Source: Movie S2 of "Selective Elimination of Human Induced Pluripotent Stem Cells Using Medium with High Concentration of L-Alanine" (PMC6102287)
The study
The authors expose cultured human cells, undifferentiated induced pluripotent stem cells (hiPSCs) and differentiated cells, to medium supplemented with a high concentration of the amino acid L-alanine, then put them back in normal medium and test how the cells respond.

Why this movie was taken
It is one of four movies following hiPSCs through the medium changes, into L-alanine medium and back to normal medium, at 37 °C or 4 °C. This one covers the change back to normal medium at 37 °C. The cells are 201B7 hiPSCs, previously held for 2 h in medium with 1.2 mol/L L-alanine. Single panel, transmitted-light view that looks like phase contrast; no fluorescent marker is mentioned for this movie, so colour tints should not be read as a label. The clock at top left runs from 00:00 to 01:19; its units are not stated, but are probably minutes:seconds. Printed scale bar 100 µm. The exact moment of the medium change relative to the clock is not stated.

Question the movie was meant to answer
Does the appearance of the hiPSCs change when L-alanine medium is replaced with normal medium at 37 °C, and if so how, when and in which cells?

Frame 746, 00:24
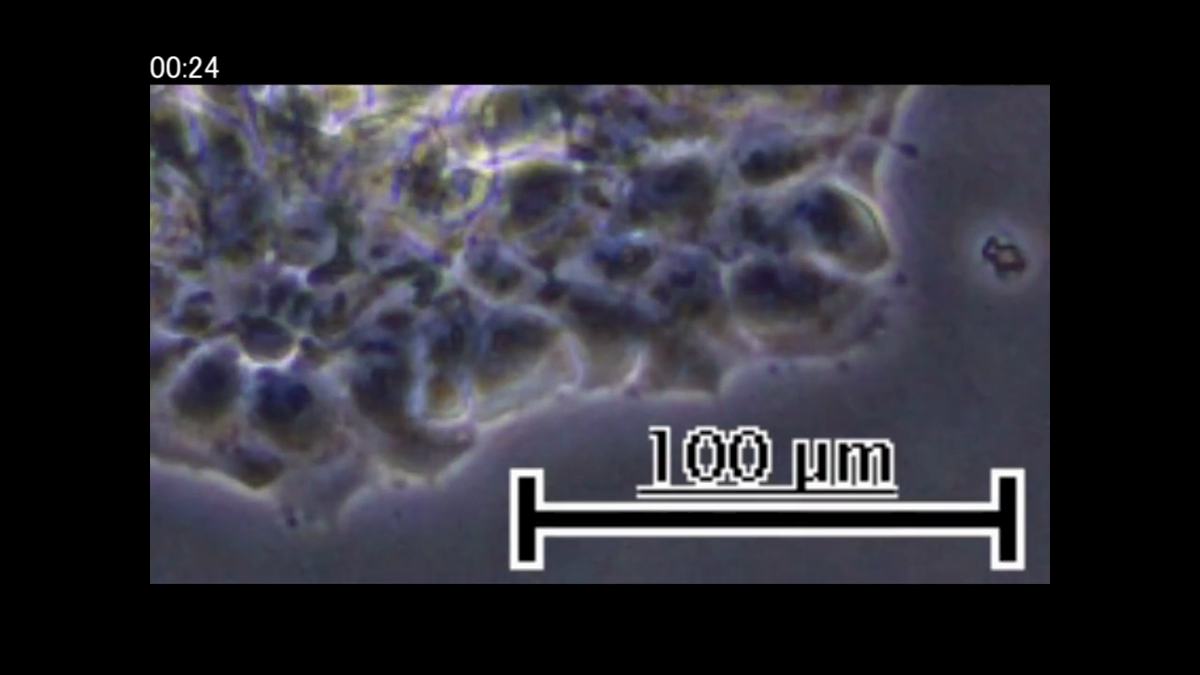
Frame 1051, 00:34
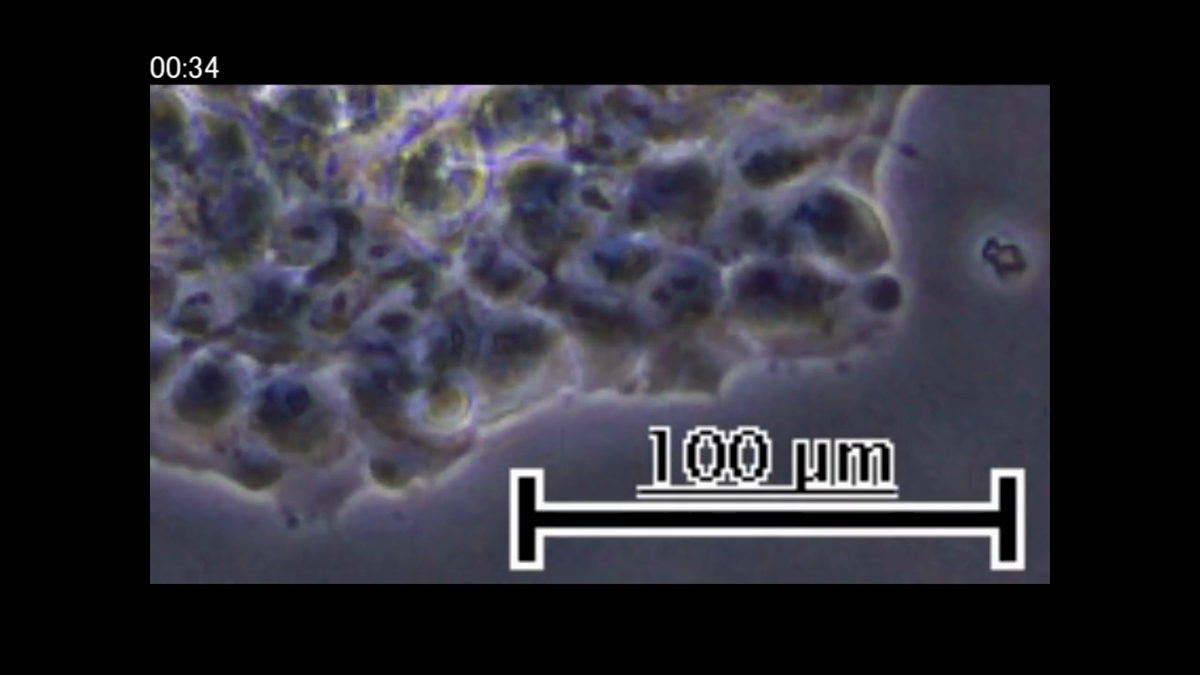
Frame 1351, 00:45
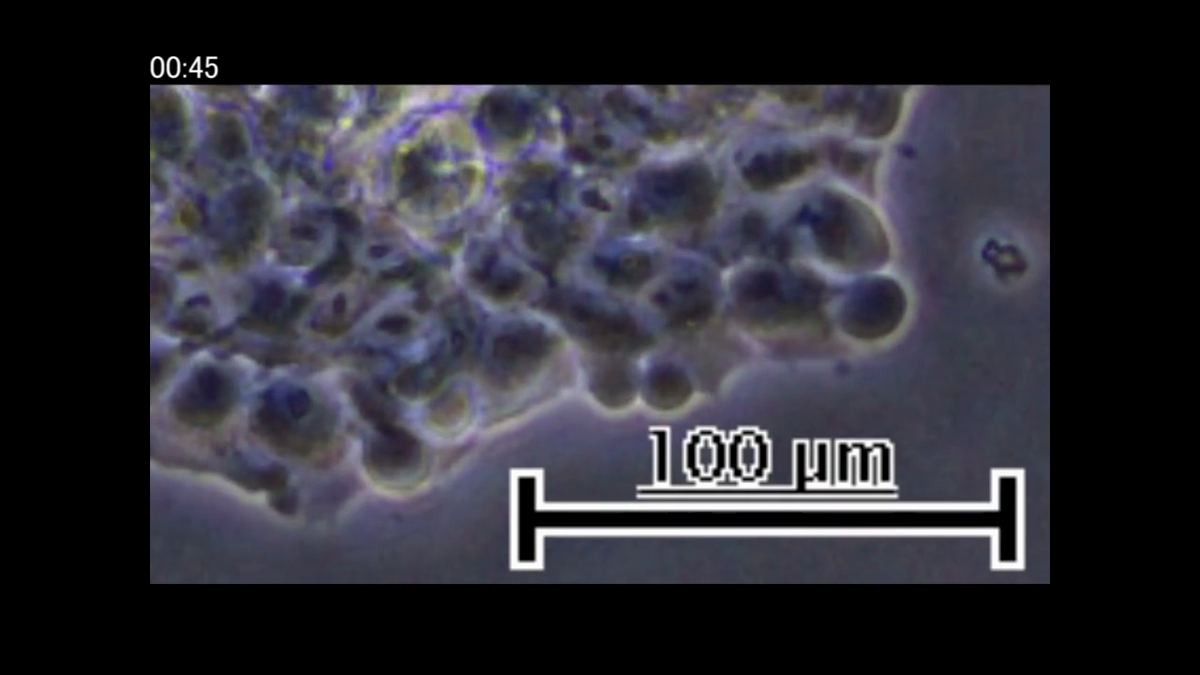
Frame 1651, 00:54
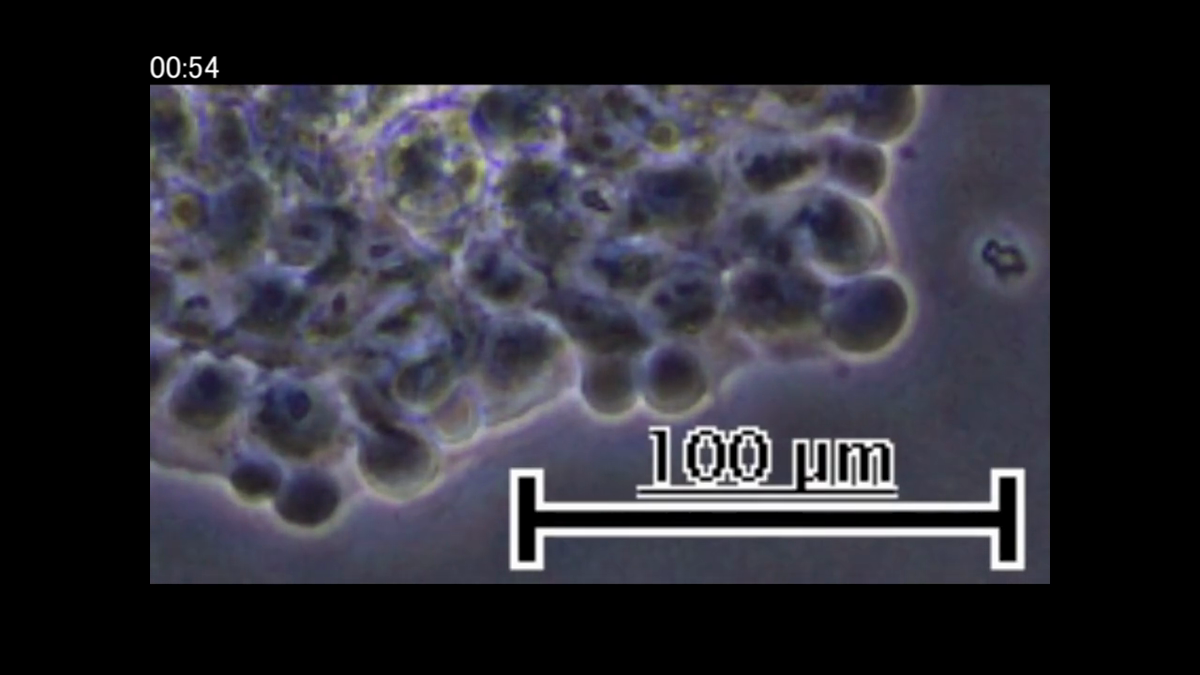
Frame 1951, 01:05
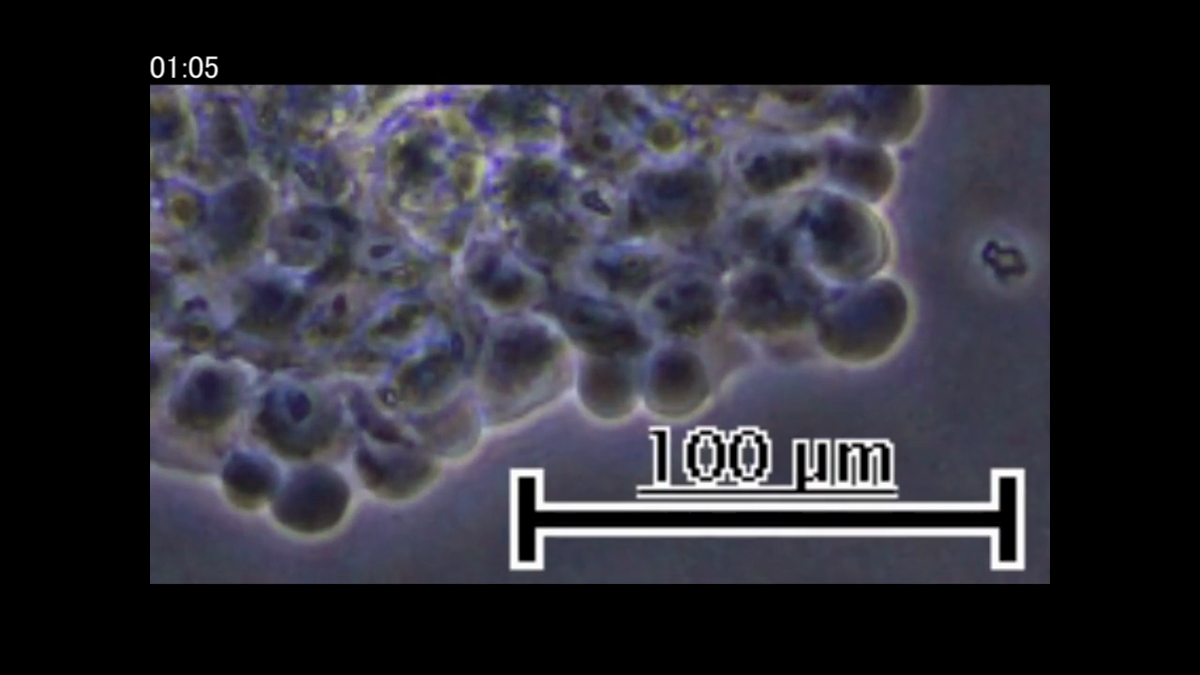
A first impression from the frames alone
Margin cells bleb late, after a latency of nearly 30 clock seconds, at scattered sites, mostly without retracting. Frames show all cells rounding from about 00:05 to 00:11 and most gaps closed by about 00:30. Large smooth spheres then start at the margin at different times: about 00:32 beside the translucent patch, 00:33 on the flank near the isolated body, 00:36 on the thin edge between them, and about 00:44 toward the opposite flank. Onset does not travel neatly along the edge. Blebbing is a known response to swelling. The long latency, the near absence of retraction and the lack of large margin blebs in the 4 °C companion are not explained by a simple osmotic step. Inference: folded membrane is used up first, then pressure from retained alanine or a temperature-dependent loss of membrane-cortex attachment sets the threshold.

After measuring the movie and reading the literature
Swelling stem cells bulge at colony edge late
In one stem-cell colony returned from concentrated alanine to normal medium at 37 °C, the gaps between cells mostly closed first, and about 25–42 seconds after the new medium arrived smooth round bulges began at seven places along the free edge, six of which were still extended when the movie ended at 79 seconds.

What cannot be tested here comes first: there is no volume, cortex, tension or alanine measurement, no non-permeant osmolyte movie and no second 37 °C release movie. The cause is therefore inference.

What is seen is clear. After the exchange, which ends by about 4.8 s, the shrunken cells fill out: the bright-gap fraction drops from 0.385 at 6 s to 0.134 at 20 s and 0.106 at 30 s. Seven spheres that I could identify along the free edge, two more than the first reader, all begin at about 30 s or later: roughly 30-33, 33, 35, 36-37, 43, 43-45 and 45-47 s. The clock is mm:ss, so the delay is about 25-42 s. Six of seven remain extended to 79 s; the one beside the translucent patch reshapes suddenly at about 57 s. Onsets are eye-read; automatic fits failed and several intensity onsets disagree with the pictures. The observation is confirmed for one colony.

The interpretation is partly supported. Use of folded membrane before detachment fits the order of events. Retained alanine fits too, but is the authors' own hypothesis. The claim that a simple osmotic step cannot explain the latency is weak: CHO cells in hypotonic medium swell at once, bleb within the first minute and take up to 5 min to retract, so lack of retraction by 79 s is unremarkable.

The 4 °C companion (1 movie) has a smooth edge to its end but does not isolate attachment. Its gap fraction is still 0.118 at 79 s, a value passed at about 23 s at 37 °C, before any sphere. Mesenchymal stem cell data give 51.8 kJ/mol for water permeability, about 11-fold slower at 4 °C by my calculation. Slower water entry and lower loading are confounded. Against slow water alone, the undated still Fig. 4B-viii looks recovered and unblebbed. The gap comparison uses one threshold.

The paper pictures the spheres in Fig. 4B-iv and calls the event drastic swelling, without describing blebs or onset times. Osmotic blebbing of stem cells and its link to membrane-cortex attachment are published. What remains is per-site timing in one colony: a new case of a known kind. The useful test is crossed load and release temperatures followed for several minutes with volume measured.

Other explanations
1. The 4 °C contrast is mainly slower swelling, the movie ending too soon. Seen: S4 gap fraction 0.341 at 6.2 s, 0.162 at 60 s, 0.118 at 79 s, a value S2 passes at about 23 s, before its first sphere (one threshold, different field and start geometry, planned multi-threshold repeat not run). For: MSC water permeability has activation energy 51.8 kJ/mol, about 11-fold slower at 4 °C by my calculation, borrowed from another cell type. Against: undated still Fig. 4B-viii looks well recovered yet unblebbed; 4 °C viability is preserved. Contributes: 0.55; whole answer: 0.2. Lower alanine loading at 4 °C is confounded with it.
2. Temperature-dependent loss of membrane-cortex attachment. No measurement bears on it; temperature changed loading, water entry and mechanics together. 0.15 as main cause.
3. Mixing delay. Against: cells begin filling out at once and cell-free background is within about 2 grey levels of its later value from 5 s. For: that background creeps 66.9 to 69 over about 13 s. 0.1.
4. Focus or optical artefact. Against: spheres with their own halos displace the outline and persist. 0.02.
5. Apoptotic or contractile blebbing. Against: onset within a minute of the exchange and sustained growth in 6 of 7. 0.05.

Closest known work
Nearest opened: PMC7750460 (passages). CHO cells in hypotonic media swell at once, bleb within the first minute, retract within 5 min at 63-189 mosM/L; at 32 mosM/L or below larger blebs merge into vesicle-like cells. Same: swelling, then blebs inside a minute. Differs: no alanine loading, not stem cells, no colony edge. Left as new: only the per-site onset times after alanine release in one hiPSC colony.
PMC6102287 (source, opened): same experiment; swelling reported, spheres pictured but not described.
PMC4255193 (passages opened): human MSCs bleb on 330 to 100 mOsm, 82% versus 62% after differentiation, linked to ERM attachment; suspension cells.
PMC5590898 (passages opened): temperature dependence of MSC water permeability; no blebs in the passages read.
Not opened, abstracts in search listings only: PMC4585749 and PMC6414319, PMC4395349.

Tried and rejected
Circle fitting lost the spheres and is not used. Timing finer than about 0.27 s was rejected because pictures are held. Mixing and focus were checked and do not account for the spheres. The bright ring at 5-7 s is a round body already present in frame 1, more likely a swelling rounded body than an early bleb, though an early bleb is not excluded. Not run because calls ran out: multi-threshold S2/S4 gap comparison and a gridded diameter check.

